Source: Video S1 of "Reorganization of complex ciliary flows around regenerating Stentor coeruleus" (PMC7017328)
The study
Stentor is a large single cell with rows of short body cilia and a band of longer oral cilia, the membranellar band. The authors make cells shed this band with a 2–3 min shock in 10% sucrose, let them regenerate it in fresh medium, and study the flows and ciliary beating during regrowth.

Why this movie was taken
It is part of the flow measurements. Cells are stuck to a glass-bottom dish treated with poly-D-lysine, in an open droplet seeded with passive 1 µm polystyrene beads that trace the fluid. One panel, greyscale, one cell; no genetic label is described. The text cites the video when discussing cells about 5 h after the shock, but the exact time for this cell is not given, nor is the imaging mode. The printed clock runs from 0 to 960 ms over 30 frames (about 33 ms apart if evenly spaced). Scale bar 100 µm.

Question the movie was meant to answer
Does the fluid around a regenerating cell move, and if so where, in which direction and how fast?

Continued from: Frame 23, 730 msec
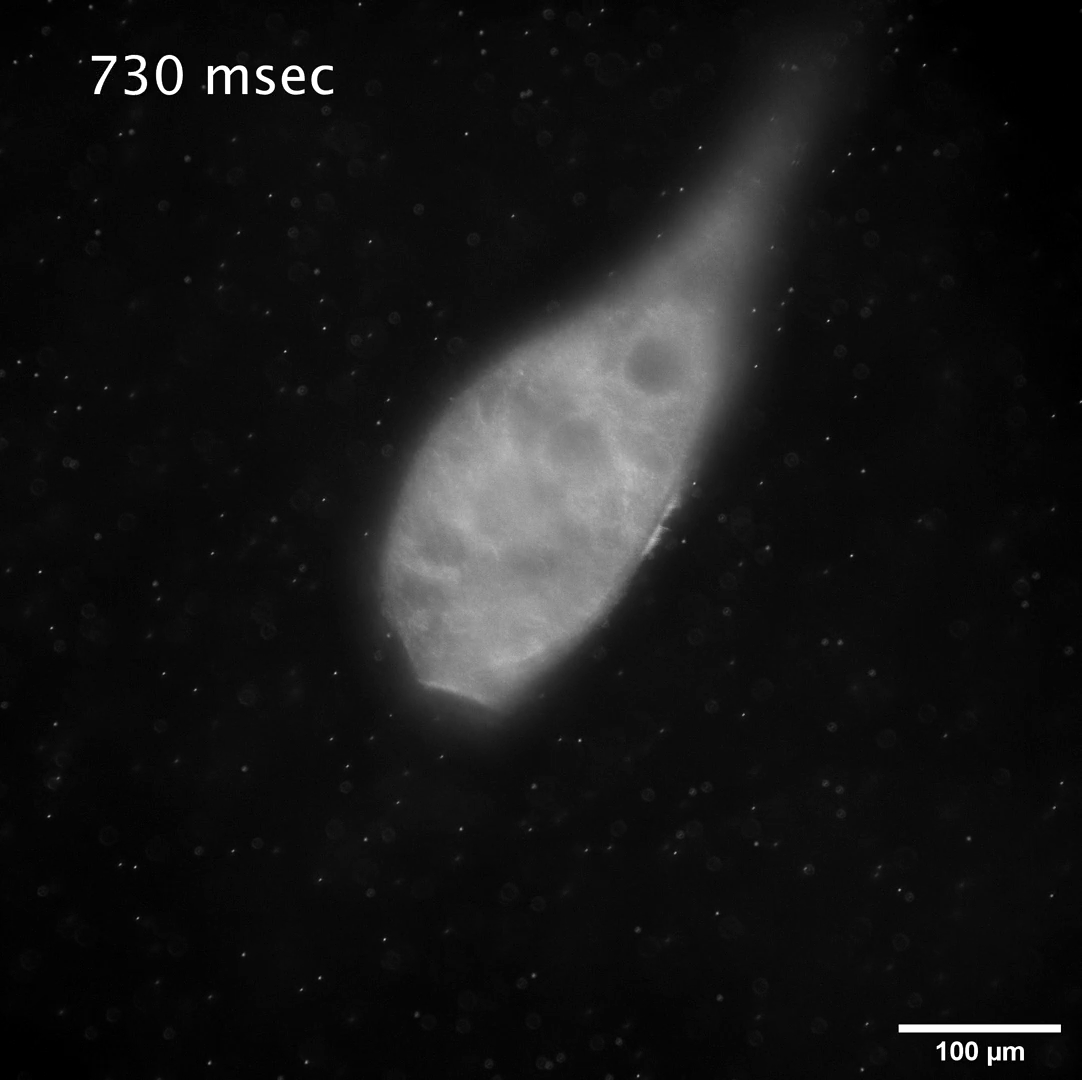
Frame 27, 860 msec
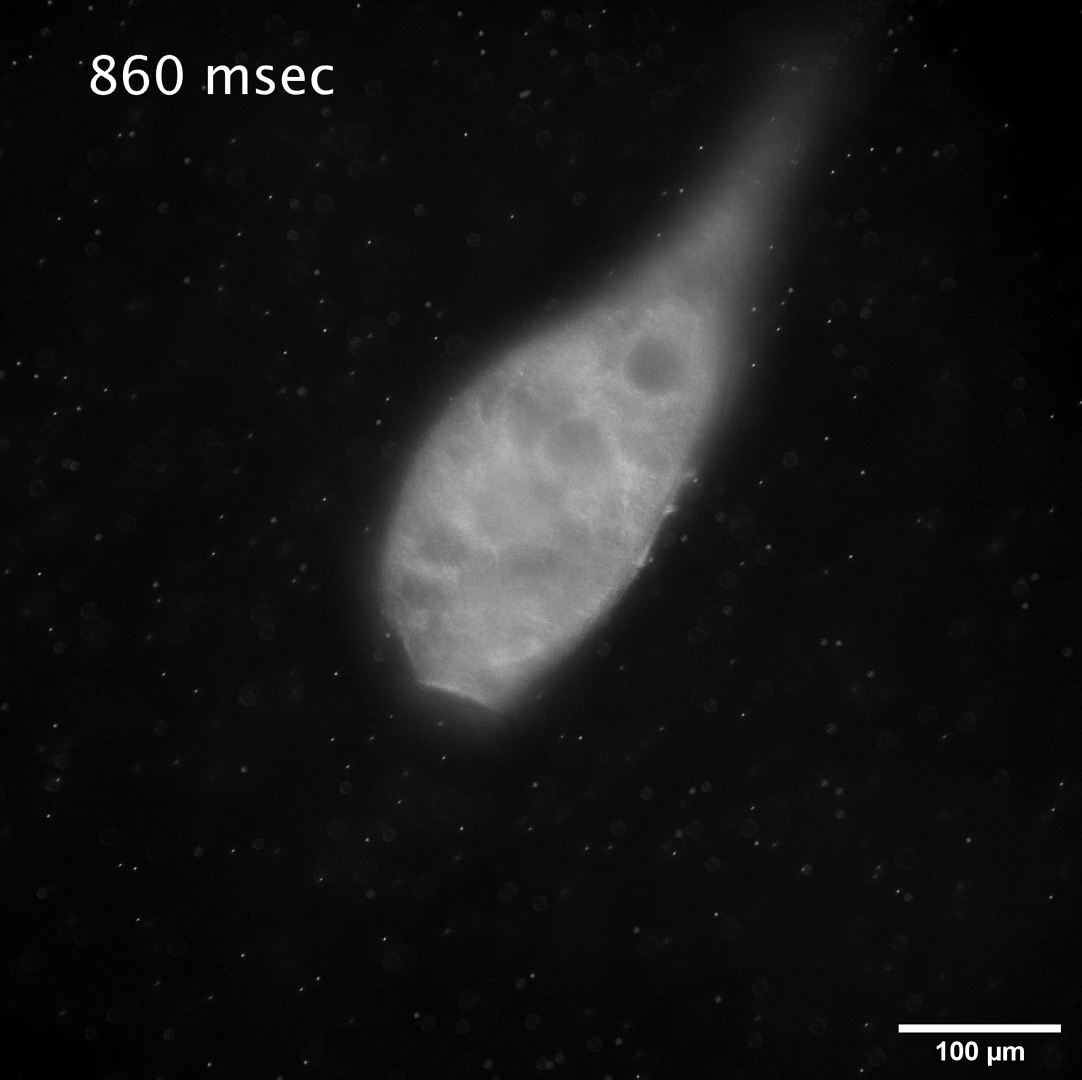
The regenerating cilia leave their flattened phase and separate into groups again, as expected when neighbouring cilia beat out of step. The streaked band persists at 760 ms and splits by 800 ms. One group then stays raised at the same spot, while the anterior group's brightest part shifts about 10 µm anteriorly by 860 ms. A third group has just appeared about 24 µm stalkward, so active cilia now show along roughly 60 µm of flank. The gaps are unequal, about 24 and 35 µm, and a three-group pattern returned after only about 260–300 ms. Neither the earlier wavelength nor the 400 ms recurrence therefore looks firm.

Near-surface flow remains mainly stalkward: the bead outside the band moves under 2 µm (about 11 µm/s), two farther toward the anterior end move 3–5 µm (25–35 µm/s), and the one beside the opposite flank moves nearly 3 µm. The bead at the stalkward end, beside the new group, now drifts about 2 µm stalkward instead of inward and anteriorly. This weakens the case for a small, steady vortex right beside the band; beat-to-beat pushing by nearby cilia could explain the reversal. The slow counterflow farther away is steadier, with most distant beads again shifting about 0.7 µm anteriorly.

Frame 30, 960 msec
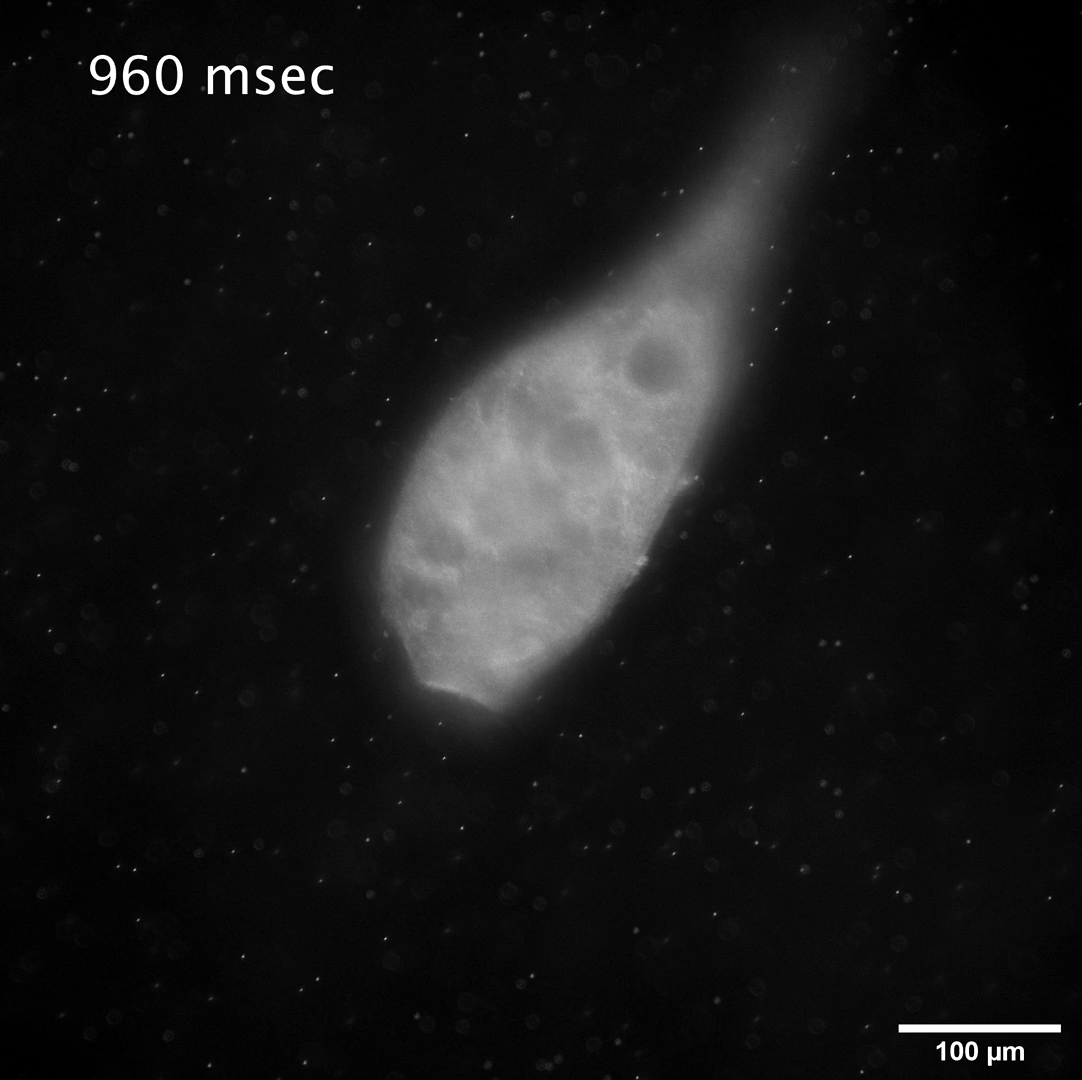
The regenerating cilia move into another combination of stroke phases, with the two ends of the active row raised while its middle lies out of view. The middle group disappears by 900 ms, the stalkward group spreads and strengthens, and the anterior streak gathers into a compact clump by 960 ms. About 55 µm of almost smooth flank now separates the two, where groups about 25 µm apart stood earlier, so no fixed wavelength can be read from this sampling.

Near-surface flow stays stalkward. The bead outside the band moves about 2 µm (20 µm/s), two farther toward the anterior end move 2–3 µm, and the one at the stalkward end keeps drifting stalkward by about 1 µm. Over this second the current is slow but not confined to the ciliated flank. A bead beside the opposite flank has moved 24 µm stalkward, beads ahead of the anterior end approach the cell, and beyond roughly 120 µm almost every bead drifts anteriorly at 5–8 µm/s. On the ciliated side the stalkward flow fades and reverses about 80–120 µm from the surface. This is the pattern expected of a stuck cell that pushes fluid along its body and draws replacement fluid back around it, probably with body cilia contributing alongside the primordium, although a general drift of the open droplet could add to the outer stream.

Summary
A *Stentor* rebuilding its shed oral band must assemble new cilia and coordinate them well enough to move fluid. Stuck to the dish, this cell can only pump, and because viscosity dominates, beads drift only while something pushes. At 0 ms the extended cell shows no obvious anterior fringe, but a ciliary tuft, probably the oral primordium, stands midway along one flank. By 100 ms different groups fade and appear, so these cilia are already beating. They form a continuous band by 330 ms, almost vanish at 460 ms, return as three groups by 560–600 ms, flatten into a 45 µm streak at 730 ms, and by 960 ms stand raised only at two ends, about 55 µm apart. Neighbouring cilia are therefore out of step. Most groups appear to travel anteriorly, but at 460–600 ms the most anterior one moves stalkward, which fits the several short metachronal waves described at about 5 h [PMC9371601]; the sampling cannot fix frequency, wavelength or direction. Meanwhile fluid streams stalkward along both flanks and anteriorly farther away, and the body does not contract.

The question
Yes, the fluid moves. The movie answers this clearly for presence, location and main directions, and partly for speed. Beside the band, a bead travels about 18 µm stalkward by 960 ms (roughly 20 µm/s). Beads nearer the anterior end cover about 20–30 µm (25–35 µm/s), and one beside the opposite flank, where no tuft shows, covers 24 µm (25 µm/s). On the ciliated side the stalkward flow falls to about 7 µm/s at 25–50 µm from the cell and reverses at about 80–120 µm. Beyond that, beads on both sides drift anteriorly at 5–8 µm/s, and those just ahead of the anterior end move toward the cell, so the streams form a recirculating pattern although no single bead completes a loop. Several near-surface beads pass in or out of focus, so the flow is three-dimensional and these speeds miss its depth component. Without a cell-free droplet, part of the outer drift could be background.

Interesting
1. Flow is faster 50–100 µm anterior to the visible band (about 35 µm/s) than beside it, and similarly brisk along the opposite flank. Body cilia, or primordium cilia outside the focal plane, may drive much of the current. I am confident of the drift, but only moderately sure of its source. Imaging at several depths, with shocked cells before the primordium forms as controls, would test this.

2. The same patch of flank fills with raised cilia and empties again at irregular intervals of about 330–500 ms, and its groups do not all travel one way. Either the young cilia beat slowly, or a faster beat is aliased: high-speed recordings from the same study show 7–8 Hz in a band at 6.5 h and about 21 Hz at 8.5 h. Confidence in a slow beat is low. High-speed kymographs of this stage would separate the two.

3. A distant anteriorward stream opposes the near-surface stalkward one. It is probably fluid returning to replace what a tethered cell pushes along its body, as in a closed droplet. Confidence in the counterflow is high, in its cause moderate; the same droplet imaged without a cell, or after the cilia are stopped, would show how much is background drift.

